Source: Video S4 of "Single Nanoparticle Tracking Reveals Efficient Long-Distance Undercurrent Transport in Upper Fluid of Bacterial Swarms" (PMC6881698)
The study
The authors spray gold nanoparticles as an aerosol onto swarming Bacillus subtilis (wild-type strain 3610) on wet agar and track single particles, to probe the thin layer of viscous swarm fluid around the cells. Their main tracers are PEG-coated 40 × 84 nm gold nanorods.

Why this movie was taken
It is a control with a different, heavier tracer, 120 nm gold nanospheres, in place of the nanorods. The paper's general setup is an inverted darkfield microscope with a 20X long-working-distance objective, circular oblique illumination and a colour camera, viewing the single layer of cells near the swarm edge. Bacteria are the dark or brownish rods; the small bright orange-red spots are taken to be the nanospheres, which scatter light. There is no fluorescent marker. Single panel, 500 frames; the frame interval is not stated for this movie. Scale bar 10 µm.

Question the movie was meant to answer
How do 120 nm gold nanospheres behave in the fluid layer of a bacterial swarm, and how does any motion they show relate to the bacteria around them?

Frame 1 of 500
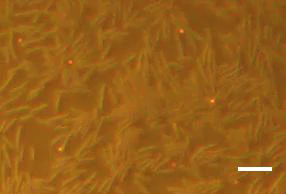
This is a swarm of Bacillus subtilis, a single layer of living rods sharing a thin film of fluid on wet agar. In swarms of this species, cells make many flagella and secrete the surfactant surfactin, which helps the film spread. Rotating flagellar bundles push the cells forward and stir the fluid, while collisions and flow align neighbours into short-lived rafts. The gold nanospheres have no propulsion, so any movement must come from thermal agitation, flow, contact with cells or attachment to something moving. The experiment asks which of these dominates, and whether a heavier tracer still reports on the fluid.

At this moment the layer is crowded but uneven. Rods several micrometres long lie side by side in small groups whose directions change over roughly a cell length or two, as expected of a swarm without one shared heading. Cell-poor pockets of fluid separate some groups, and a few rods stand alone at their edges. About half a dozen nanospheres are scattered widely, with no obvious clustering; one lies against the end of a rod, though a single frame cannot tell attachment from chance proximity. Some patches of cells look smeared, possibly from fast swimming, but compression could do the same. Motion itself cannot yet be judged.

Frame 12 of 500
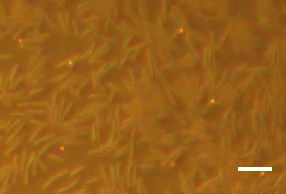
The swarm cells keep exchanging neighbours while the nanospheres hardly move, so the activity of the cells is not being passed on to these tracers. Rods have filled much of the open fluid on the left, and a fan-shaped group has formed there from differently oriented cells. This fits self-propelled rods that align on contact and then slide apart. Turnover is uneven: a short rod beside the lower-left sphere holds its place for much of the interval, and a diagonal group of rods in the lower-right corner does not move at all.

Five spheres stay within about half a micrometre. The lower-left sphere shifts slightly more early on and then stays put, and two faint spheres near the scale bar shift by about 1 µm. A near-upright streak stands above the right-hand sphere throughout, perhaps stuck cells or a mark on the agar, so stationary material could help hold that sphere.

Free spheres in stirred fluid should drift with it and jiggle. The still ones are probably held at a surface, perhaps settled on the agar, though so short an interval cannot prove permanent sticking.

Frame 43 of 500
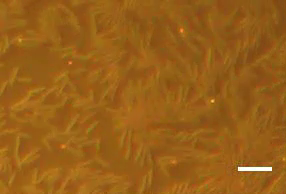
The swarm cells dissolve and rebuild their rafts around nanospheres that mostly stay put. The fan-shaped group on the left breaks up early, streams of roughly parallel rods pass through, and sparser, mixed-direction cells follow. Rods touching the upper-left sphere leave it in open fluid, yet it shifts by only about 0.2 µm, as do three others. Brushing contact and nearby flow therefore fail to dislodge them, which supports the idea of surface-bound tracers.

Not all are equally fixed. The lower-left sphere wanders by roughly 1.5 µm and partly returns as rods come and go, and the bottom-centre sphere steps about 0.7 µm. They are probably loosely held, and pushes from passing cells or flow could shift them, though no single push is resolved.

Two faint spheres near the lower right behave differently from each other. One stays close to the scale bar and shifts by less than 2 µm. The other passes the bar and travels about 8 µm toward the right edge, then pauses there. It is carried by flow or a cell, so the 120 nm tracer is not always immobile.

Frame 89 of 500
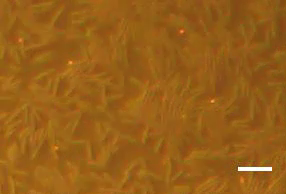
The swarm cells keep reshuffling, and the spheres now separate more clearly by how firmly they are held. Rods stream into the open fluid between the two upper-left spheres and have largely filled it by the end, yet both spheres, the top one and the right-hand one stay within about 0.5 µm. Cells at this density still cannot shift them, which strengthens the case for surface adhesion.

The lower-left sphere instead creeps about 2 µm in one main direction, as small fans of rods assemble beside it. It is probably weakly held and nudged by neighbours or flow; a single rod carrying it would be expected to take it much farther. The bottom-centre sphere creeps almost 3 µm sideways in small steps and dims among cells.

The mobile sphere at the lower right moves inward about 6 µm, pauses, then heads back and disappears at the right edge. Such a reversal fits changing local flow or cell contact better than steady drift. The slower sphere beside the scale bar shifts less than 2 µm. A faint sphere also appears near the centre, perhaps entering focus.

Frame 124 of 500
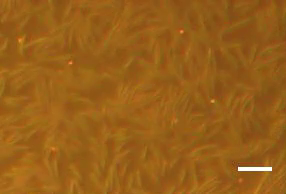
The swarm cells pack more tightly without losing their mixed headings. Open fluid on the left fills as small fans and curved groups form and dissolve around the lower-left sphere. The four firmest spheres (the two at upper left, the top one and the right-hand one) still stay within about 0.4 µm, so this denser traffic does not dislodge them, which again supports surface adhesion.

The lower-left sphere wanders within roughly 1 µm of its starting point, changing direction as its neighbours are replaced. That suits a loose hold disturbed by varied pushes or local flow.

The faint spot near the centre persists, so it is probably a real sphere. It barely moves at first, then shifts almost 3 µm in total, mostly late and beside a patch of closely aligned rods. Its hold may have given way, though no pushing cell is resolved.

The sphere beside the scale bar stays within about 0.8 µm. It is a different particle from the mobile one that left at the right edge, so two spheres that lay only a few micrometres apart were held very differently.

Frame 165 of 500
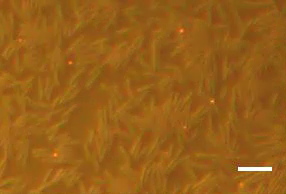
The swarm cells move unevenly, and the loosely held spheres tend to shift when their neighbours do. Diagonal rafts cross the left side and move on, leaving a fluid pocket, while a short upright rod near the lower-left sphere barely moves for part of the interval. That sphere takes two steps of about 1 µm in different directions, then almost stops while this rod is there. It moves another 1 µm once the rod has gone and horizontally aligned cells surround it. Local pushes or flow probably drive it, though one coincidence cannot show which.

The central sphere travels almost 4 µm, quickly at first and then slowly, while a patch of aligned rods stays nearby. It therefore seems to slip past these cells rather than ride with them, perhaps dragged by flow.

The lower-right sphere moves about 1.5 µm and partly returns. The two upper-left spheres and the right-hand one remain fixed. The top one swings out by about 0.6 µm, stays there for some 15 to 20 frames and returns, as a sphere on a short tether would, so the hold varies between individual spheres.

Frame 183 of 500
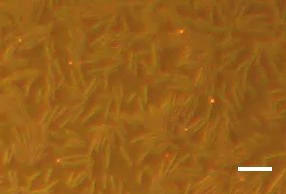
The swarm cells close the fluid pocket on the left with diagonal rods, and a new fan gathers beside it late on, while the loosely held spheres creep rather than jump. The lower-left sphere moves about 2 µm toward the bottom edge in small increments. From midway a few horizontal rods stay at its side, ending against it. It shifts less than 1 µm while they are there and is not swept off, so these cells may be slow or hemmed in, and attachment to them remains possible.

The lower-right sphere creeps about 1.7 µm the opposite way. Opposed paths argue against one shared current and favour local pushes or flow. The central sphere slows to under 1 µm, mostly late.

A dim sphere at bottom centre, possibly the one lost earlier, reappears and stays within about 0.5 µm, so cells or focus may have hidden it. The four firmest spheres remain within about 0.3 µm despite changing neighbours, consistent with continued adhesion.

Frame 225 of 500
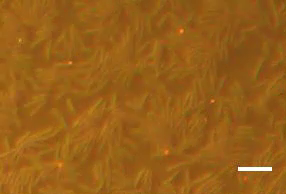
The swarm cells trade one local order for another around the lower-left sphere. The fan of upright rods beside it breaks up, and diagonal rods gather into a long raft that swings to a shallower angle as fluid opens above it. The sphere creeps about 2 µm toward the bottom edge while horizontal rods still lie at its side. Once they are gone it stays behind, then shifts about 1 µm sideways and partly back. This weakens the earlier idea that it was attached to those cells and favours a loose hold disturbed by changing pushes or flow.

The central sphere speeds up again. It starts at the tip of a rod, slips between aligned rods and moves about 8 µm, coming within about 3.5 µm of the right-hand sphere before dropping back by about 2 µm. It leaves the rods it touched, so it is not simply attached to one cell. The bottom-centre sphere wanders about 1 µm and largely returns, and the lower-right sphere shifts about 1 µm.

The four firmest spheres stay within about 0.3 µm while their neighbours change and this traveller passes close to one of them, so adhesion still outweighs the stirring by the cells.

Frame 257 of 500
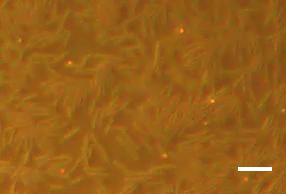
The swarm cells swap a loose raft for a fan on the left, while the stirring again moves only the weakly held spheres. The diagonal raft shortens as the fluid pocket above it widens. Radiating rods then gather on its left flank and mixed-direction cells fill the pocket, while fluid opens near bottom centre.

The lower-left sphere creeps almost 2 µm toward the bottom edge, mostly early, then nearly stops with horizontal rods close by. It has kept this overall heading for several intervals, so a weak, persistent local flow or repeated pushes from one side may bias a loose hold. The bottom-centre sphere moves the same way but backtracks, ending about 1 µm off. The lower-right sphere now barely moves.

The central sphere, now below the right-hand one, shifts over 1.5 µm and partly returns, so its fast run has ended without its being carried away. The four firmest spheres stay within about 0.6 µm despite replaced neighbours, which makes field drift an unlikely cause and supports adhesion. Another spot appears at the right edge at the end, too briefly seen to interpret.

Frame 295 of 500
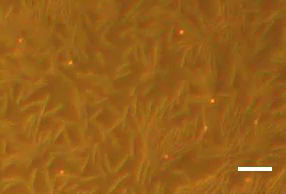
The swarm cells loosen into slow, mixed-direction rods on the left, while a newly entered sphere shows that an unheld 120 nm tracer can travel. If one particle, the spot from the right edge moves inward about 10 µm, slowly at first, then quickly, then slowing. It finally turns and covers about 3 µm on a new heading. Shifting flow or passing cells probably carry it; one steady current would not explain the turn.

The lower-left sphere moves sideways about 1 µm and returns, so its earlier bias toward the bottom edge was temporary. A near-horizontal rod lingers beside it for most of the interval, apparently slow or hemmed in. The bottom-centre sphere wanders about 1 µm as a fan fills the fluid pocket nearby, and the faint one below the right-hand sphere ends about 1.5 µm away.

The four firmest spheres stay within about 0.4 µm, so adhesion rather than weight alone probably explains their immobility.

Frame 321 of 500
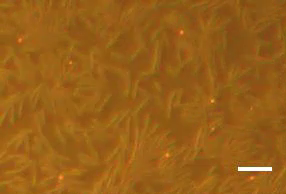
The swarm cells open and refill space while the partly free spheres follow separate paths, so no shared current is carrying them. On the left, upright rods thin out and a fluid pocket widens midway. Near-horizontal rods then enter, and a mixed-direction fan replaces the pocket.

The recently entered sphere moves about 2.5 µm early, almost stops, then turns and travels about 3 µm back inward. This stop-and-turn path suggests intermittent capture or short-lived local flow, with contact from unseen parts of cells also possible. The faint sphere below the right-hand one follows an arc, ending over 2 µm sideways, which fits local swirling but does not prove a vortex.

The lower-left sphere creeps about 1.5 µm toward the bottom edge, starting before the horizontal rods arrive, so they cannot be its only driver. The bottom-centre sphere shifts only about 0.5 µm among aligned rods. The four firmest spheres remain in place, consistent with continued adhesion.

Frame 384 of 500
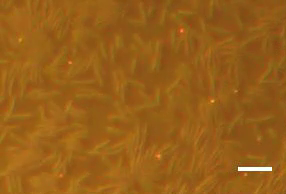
The swarm cells turn over on the left, from diagonal rafts through upright and then near-horizontal groups to mixed rods, while two weakly held or free spheres range widely on opposite headings. The recently entered sphere moves inward about 10 µm, then turns twice and ends nearly 7 µm from its start. Near the middle of this path it comes within about 5 µm of the right-hand sphere, which does not move, so two spheres close together respond very differently. That favours adhesion over still fluid as the reason the firm ones stay put. The upper-left pair also holds, and the top sphere swings by about 0.5 µm and returns.

The faint sphere below the right-hand one makes the longest run so far. After lingering, it is carried outward, probably about 15 µm, with roughly half of that in fewer than ten frames, then stalls and comes back about 2 µm. It is very dim while moving fastest, so its identity is likely rather than certain.

The bottom-centre sphere creeps about 2.5 µm sideways beside a lasting fan of upright rods, then stops, probably from sustained local pushes or flow. The lower-right one drifts 2 µm in a similar direction, but the lower-left one moves toward the bottom edge and back, again arguing against one shared current.

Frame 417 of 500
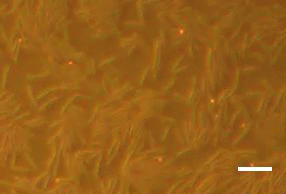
The swarm cells keep rebuilding their local order, and one mobile sphere passes very close to a fixed one without disturbing it. It moves about 9 µm inward and toward the bottom edge, quickly early on, then creeping, and comes within about 2.5 µm of the right-hand sphere, which stays put. This is a closer pass than before and again favours adhesion over still fluid.

A second mobile sphere, the one carried outward earlier, moves back inward about 5 µm and then stalls at the tip of a near-horizontal rod. As that rod slides past and swings to a diagonal, the sphere lies along its side and shifts by only about 1 to 2 µm back and forth. Contact with a single cell is therefore visible here, but the rod goes past the sphere rather than carrying it.

On the left, upright rods fan out beside the lower-left sphere as it shifts over 1 µm, then disperse while it nearly stops, consistent with brief pushing. Diagonal, gently bent rods follow; some may be cells joined end to end. The bottom-centre sphere also moves mainly early. The lower-right one ends about 3 µm away, partly hidden behind the scale bar. The firm four hold.

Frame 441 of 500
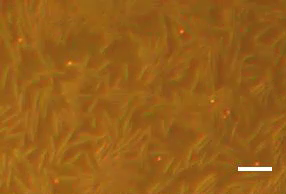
The swarm cells bring two mobile spheres together near the right-hand fixed one. The outer sphere moves inward about 6 µm, mostly midway, then turns, while the inner one first hardly moves and then shifts about 2.5 µm outward to meet it. Their separation falls from about 8 µm until, for a frame or two, they merge into one unresolved spot. They then reappear 1.5 to 2 µm apart, with the line between them swung from near-horizontal to steep. Converging local flow that then turns could do this, as could both lodging among the same cells. Because they touch or overlap briefly, which one is which afterwards is uncertain, but they separate within a few frames, so they did not stick firmly.

Near bottom centre, a broad patch of rods narrows into a diagonal fan that swings to a shallower angle and then persists. The nearby sphere stays within about 1 µm, so reorienting neighbours do not always move it. The lower-left sphere nearly rests, and the lower-right one takes one early step of about 1.5 µm. The firm four stay in place, so adhesion still holds while free spheres travel.

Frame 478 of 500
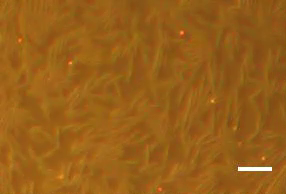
The swarm cells now move the bottom-centre sphere after a nearly confined spell. It shifts only about 1 µm at first, then travels about 9 µm toward the bottom edge, fastest midway and with a sideways swerve, while diagonal rods crowd nearby. Its hold has probably given way, so weak holding can be temporary; push and flow cannot be told apart.

The two mobile spheres also move toward the bottom edge but separate from under 2 to almost 5 µm, which again shows that they were not stuck together. Near-upright rods gather around them and under the right-hand sphere, which stays fixed. The lower-left and lower-right spheres each creep about 2 µm, partly away from the bottom edge, so one shared current again fits poorly.

On the left, upright rods give way to near-horizontal ones, then to loose, mixed headings. Three of the firm four stay within about 0.4 µm, while the top one holds a position about 0.6 µm off for much of the interval, consistent with adhesion that leaves it a little slack.

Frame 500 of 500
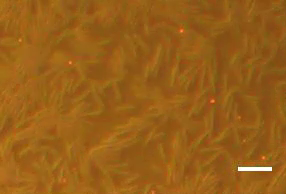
The swarm cells rebuild their local order to the last frame, and the two mobile spheres give the clearest hint yet of a shared local push. Both barely move at first, then step outward and away from the bottom edge together by about 1.5–2 µm, while the nearby right-hand sphere stays fixed. Afterwards the upper one continues and the lower one partly returns, so their gap grows from almost 5 to nearly 7 µm. A brief current that soon diverges would explain this, though unresolved cell contacts could too.

On the left, upright rods gather beside the lower-left sphere as it shifts over 1 µm toward the bottom edge, then give way to a curved, shallower raft. The bottom-centre sphere is lost for a while near the edge, so its path is uncertain.

Three of the firm four stay within about 0.3 µm. The top one swings back about 0.7 µm to where it began, so it is tethered rather than rigidly fixed. Across the movie, how a 120 nm sphere is held, probably at the agar, seems to decide whether it reports the fluid: held ones ignore the swarm, and freer ones move intermittently and mostly independently.

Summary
Each swarm cell swims with rotating flagella. In a crowded film, collisions and flow sort the cells into rafts that soon dissolve. From frame 1 to 500, most rods here kept regrouping without any lasting common heading, and fluid pockets opened and refilled. The nanospheres responded in three ways:
- Three (two at upper left and the right-hand one) stayed within about 0.4 µm throughout, under cell traffic and in open fluid. The top one rocked over about 0.9 µm along one axis and always came back.
- Others crept in small steps. The lower-left sphere ended about 9 µm toward the bottom edge. The lower-right one ended about 11 µm away on a different heading. The bottom-centre one crept about 5 µm, then travelled about 9 µm in frames 441–478.
- Three more moved widely between pauses and turns: one near the lower right that left at the edge by about frame 86, the central one, probably carried 15 µm outward in frames 335–363, and one that entered from the right edge after frame 250. The last two met and overlapped near frame 434, then separated.

Differences in holding probably explain this range, with local flow or cell pushes moving the freer spheres.

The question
The movie answers this partly. It clearly shows that many 120 nm spheres do not follow the swarm: the firm four keep their places from frame 1 to 500 while their neighbours change. Steps of the freer spheres are essentially uncorrelated with each other, which argues against one shared current and fits local stirring. Frames 384–417 are most telling. A mobile sphere passes within about 2.5 µm of the fixed right-hand one without shifting it, and a second sphere stalls at the tip of a rod that then slides past without carrying it. In the study's nanorod movie the overlaid tracks show many tracers wandering over many cell lengths, so these spheres do look less mobile, but that movie is a separate swarm and cannot isolate size or weight. The movie cannot separate pushing from flow, show what holds the spheres, or give speeds without a frame interval.

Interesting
1. The spheres may differ in depth. I favour the agar as the holding surface because heavy gold should sink, but standing still does not prove it: polystyrene beads described as floating at the air surface in the study's other control are also almost motionless. Earlier work also disagrees on that upper surface: it was stationary in *E. coli* swarms, but tracers on *B. subtilis* swarms moved superdiffusively (both cited in PMC4613199). I am confident of the different mobilities, not of their cause. Focus stacks and changed particle coatings would test this.

2. Some cells do not join the swarm's motion. A diagonal group of rods in the lower-right corner stays in place from start to end. A near-upright rod between the top and upper-left spheres stays from about frame 125 to 430, then is lost, with a similar rod there at frame 500. A streak above the right-hand sphere is also permanent, though it could be a mark on the agar. These may be stuck, hemmed-in or poorly flagellated cells. Cell tracking with flagellin staining could distinguish these.

3. The two mobile spheres converge, overlap, reappear side by side and briefly step together (frames 417–500). This may report a flow patch several micrometres wide, but confidence is low with one pair whose identities could swap at the overlap. More tracers, with paired displacements compared against cell velocity maps, would test it.

